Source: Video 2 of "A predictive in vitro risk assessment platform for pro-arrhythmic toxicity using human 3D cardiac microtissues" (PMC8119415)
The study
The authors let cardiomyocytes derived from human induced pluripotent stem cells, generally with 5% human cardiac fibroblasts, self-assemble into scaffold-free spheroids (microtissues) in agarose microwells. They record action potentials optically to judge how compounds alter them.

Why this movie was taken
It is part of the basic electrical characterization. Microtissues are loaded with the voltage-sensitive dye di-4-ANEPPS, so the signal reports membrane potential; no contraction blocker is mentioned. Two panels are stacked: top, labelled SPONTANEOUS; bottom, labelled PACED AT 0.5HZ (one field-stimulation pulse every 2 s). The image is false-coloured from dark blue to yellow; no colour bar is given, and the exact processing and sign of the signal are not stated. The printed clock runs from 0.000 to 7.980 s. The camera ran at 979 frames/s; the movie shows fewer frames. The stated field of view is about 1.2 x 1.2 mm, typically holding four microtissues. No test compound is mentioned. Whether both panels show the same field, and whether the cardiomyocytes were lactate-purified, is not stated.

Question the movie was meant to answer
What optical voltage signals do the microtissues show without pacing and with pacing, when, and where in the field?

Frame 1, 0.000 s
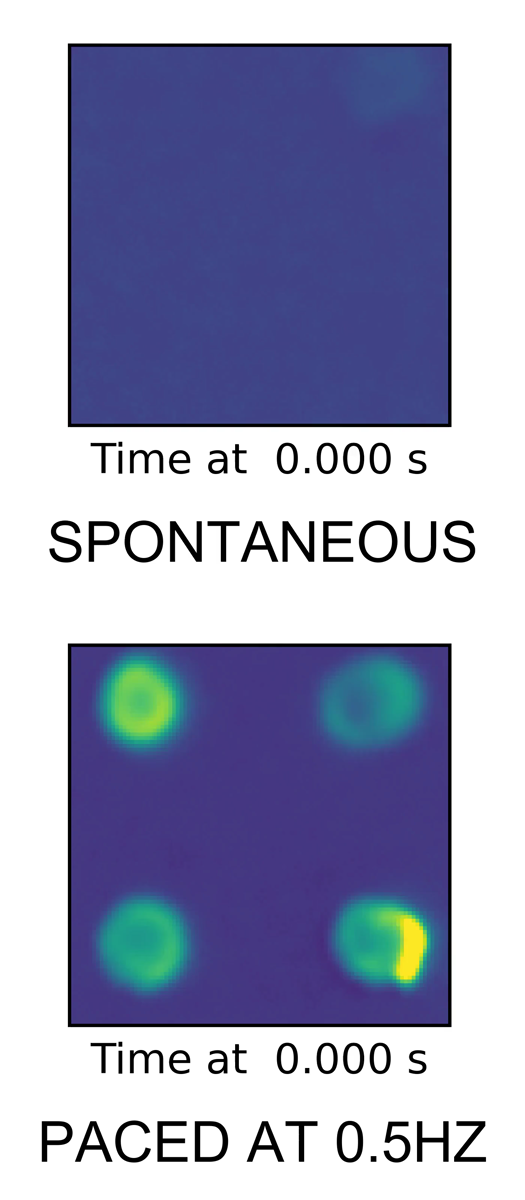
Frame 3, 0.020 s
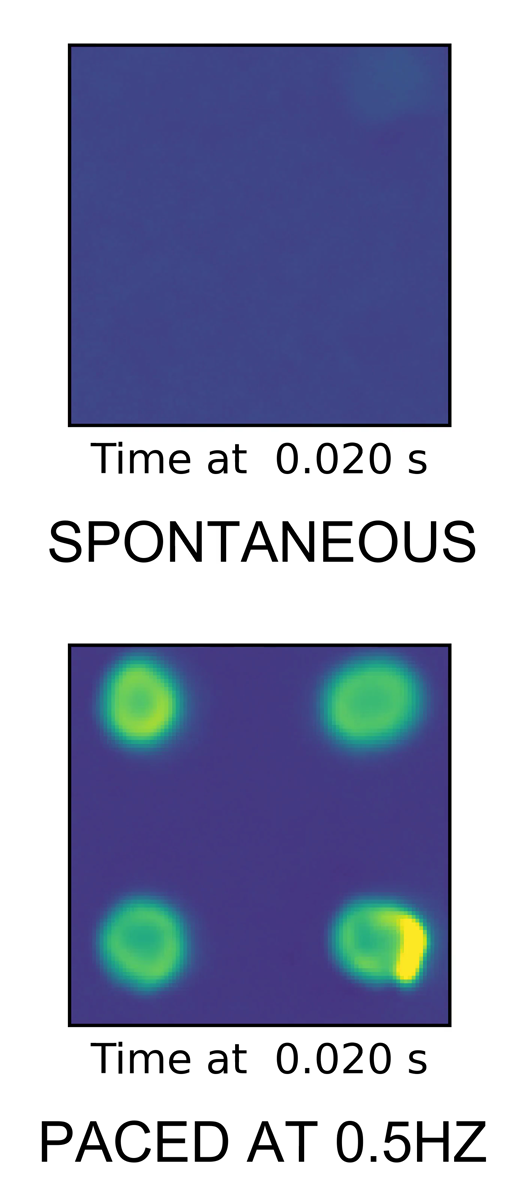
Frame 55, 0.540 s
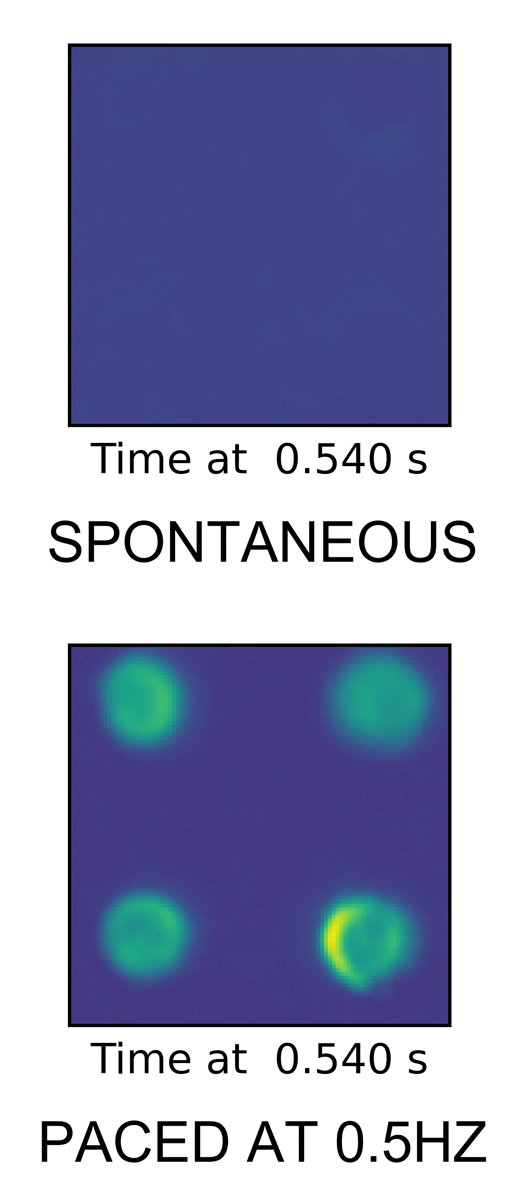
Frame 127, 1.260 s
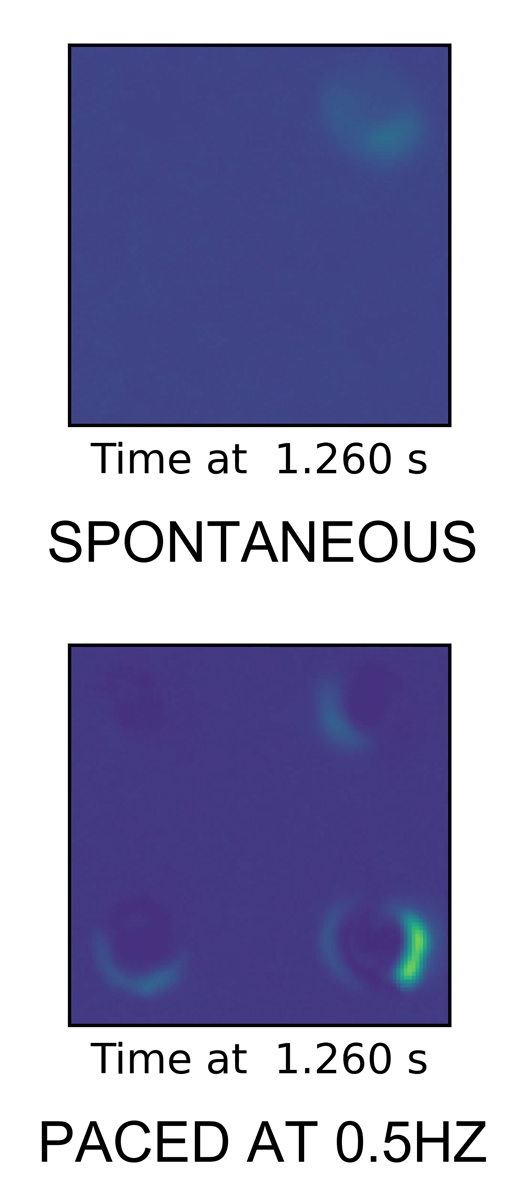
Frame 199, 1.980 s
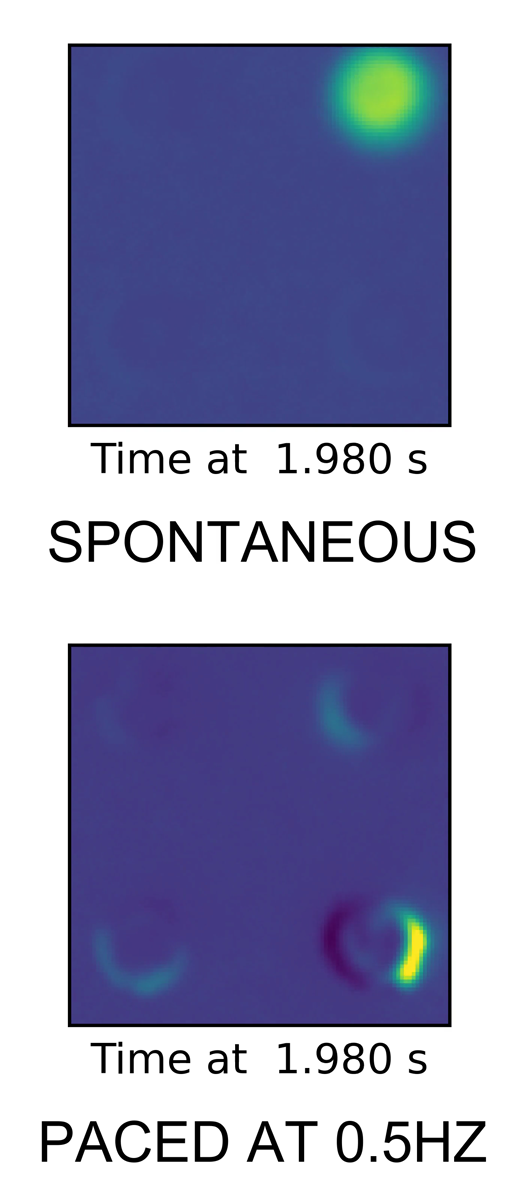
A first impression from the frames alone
The single beat may have been the second of a pair about 2.3-2.5 s apart, followed by a pause of more than 6.3 s. Seen: at 0.000 s the corner tissue has a faint patch on its outer/upper part. This fades by about 0.2 s, and a lower arc takes over from about 0.44 to 0.92 s. After the clear action potential at 1.600 s, the same sequence returns: an upper patch at 2.28-2.52 s, a faint arc at 2.72 s and a stronger arc at 2.96-3.2 s. Inference: the first frames look like the mechanical tail of an earlier beat whose upstroke came roughly 0.7-0.9 s before the clock started. That would make the first interval about 2.3-2.5 s, and the next one exceeds 6.3 s. The tissue would then be firing irregularly, in a couplet or short burst with a pause, or its pacemaker would have failed abruptly, rather than simply being slow. The accelerating ramp from about 1.0 s has no counterpart at the matching time after the second beat (about 3.4 s). The notes allow a mechanical reading of the opening patch but do not align the two sequences or estimate an interval.

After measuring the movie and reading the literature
Opening flicker is no proof of earlier beat
A faint glow in one unpaced heart-cell ball at the start of the recording resembles the end of a heartbeat, but a very similar glow of the same strength returns once more than four seconds after the only beat with no beat in between, so this single clip cannot show that a pair of beats and a pause took place.

The deciding test, a recording of the second before the clock starts or of many intervals, cannot be run on this clip. The unpaced panel holds 1 upstroke in 1 tissue, at 1.60 s, and no complete interval.

The first reader took a faint opening patch for the relaxing tail of an earlier beat, making a pair about 2.4 s apart and then silence. The patch is real: centre and upper part stand 0.034 and 0.033 above background at time zero (noise 0.0017), fade by 0.25-0.4 s, and a lower arc takes over and ramps into the beat. The order after the beat is similar, at lags of 2.24-2.50 s. The method recovers the 2 s pacing interval in 4 of 4 paced tissues.

The strength does not match. The post-beat tail carries a large displacement and a dark lower edge (-0.06 to -0.08); the opening has almost none (-0.009). A disc the reader did not list stands at 5.9-6.9 s, over four seconds after the only beat, with the opening's strength (gain 0.9-1.03; single-frame error 0.23-0.31 against 0.72-0.77 at best after the beat). It fades and the lower arc returns by 7.6-7.98 s with no upstroke. So, in 1 recurrence in 1 tissue, a similar sequence occurs without a beat, and its presence at the start cannot by itself date one.

Several measurements go the other way. If an earlier beat may be weaker, the post-beat tail fits about as well up to 0.8 s (0.53, 0.62, 0.59 against 0.49, 0.65, 0.66) and better at 1.0 s (0.60 against 0.77). At natural size, 1.1 and 1.4 s templates favour it. The late sequence is about 2.2 times slower than the opening, and the opening's centre fades at nearly the post-beat speed. The weaker-beat account needs a patch 6-7 times weaker but an arc only halved, which is awkward, not impossible.

I put a beat-free slow fluctuation at about 65% and an earlier weak beat at about 27%. The cause of the fluctuation (voltage, tone or focus) is untested. Even with an earlier beat, one interval and one open-ended silence would not establish a couplet or pacemaker failure.

The paper already says spontaneous beats were very rare, often one per 8-10 s scan, citing this movie. None of its seven figures plots this spontaneous trace; supplementary figure images could not be displayed. Variable intervals are known in such cells. The other movies have no unpaced data.

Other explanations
1. Tail of an earlier, weaker beat about 0.65-0.9 s before the clock: about 27%. For: order, outline, fade speed of the centre, and free-gain fits at lags 2.21-2.45 s, close to the reader's 2.3-2.5 s. Against: the needed gain is not constant, 0.14-0.16 for the patch and 0.52 once the arc is included, so the patch would be 6-7 times weaker and the arc only about half; lower-edge deficit -0.009 against -0.06 to -0.08; and a patch of this kind occurs without a beat at 5.9-6.9 s. Not excluded.
2. Start-of-record or baseline-fit artefact: about 5%. For: processing unstated; the group later used a polynomial baseline (PMC9901774). Against: other tissues lack the patch; paced tissues show only a small steady drift over four cycles, no first-cycle anomaly.
3. Vibration, fluid level or similar: about 3%. Against: only this tissue changes.
Separately: even if rival 1 is true, one interval plus one open-ended silence would not establish a couplet, burst or pacemaker failure.

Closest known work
Nearest: PMC8119415 (source, opened): same recording; rare spontaneous beats, often one per scan; no couplet claim. 
PMC9901774 (opened, passages): same kind of microtissue and analysis; describes baseline drift, contraction artefacts and slowly rising pacemaker potentials; no spontaneous-interval statistics in the passages read. 
PMC8178324 (opened, passages): human ES-cell cardiomyocyte clusters in agarose; cluster mean intervals 0.75-3.9 s, single cells 0.44-7.2 s, with variability; video motion, not voltage. 
PMC6773847 (opened, passages): beat-rate variability of hESC and hiPSC cardiomyocytes on electrodes. 
Left as new: nothing established; only one unreplicated beat-free recurrence of the disc, cause unknown.

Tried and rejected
Lag alignment at natural size. Weaker-beat test with free amplitude and time stretch 0.5-2.5: with both free the late sequence wins at 0.3 and 0.5 s (0.38 v 0.46; 0.45 v 0.56), they tie at 0.8 s (0.58 v 0.57), and post-beat wins at 1.0 s (0.71 v 0.60). So this test does not decide, and I raised the earlier-beat rival from 13% to 27%. Edge artefact: no first-cycle anomaly in paced tissues. Repeated frames: none among kept frames. Only every second file frame (20 ms) was available. Other movies: no unpaced segment (legends).

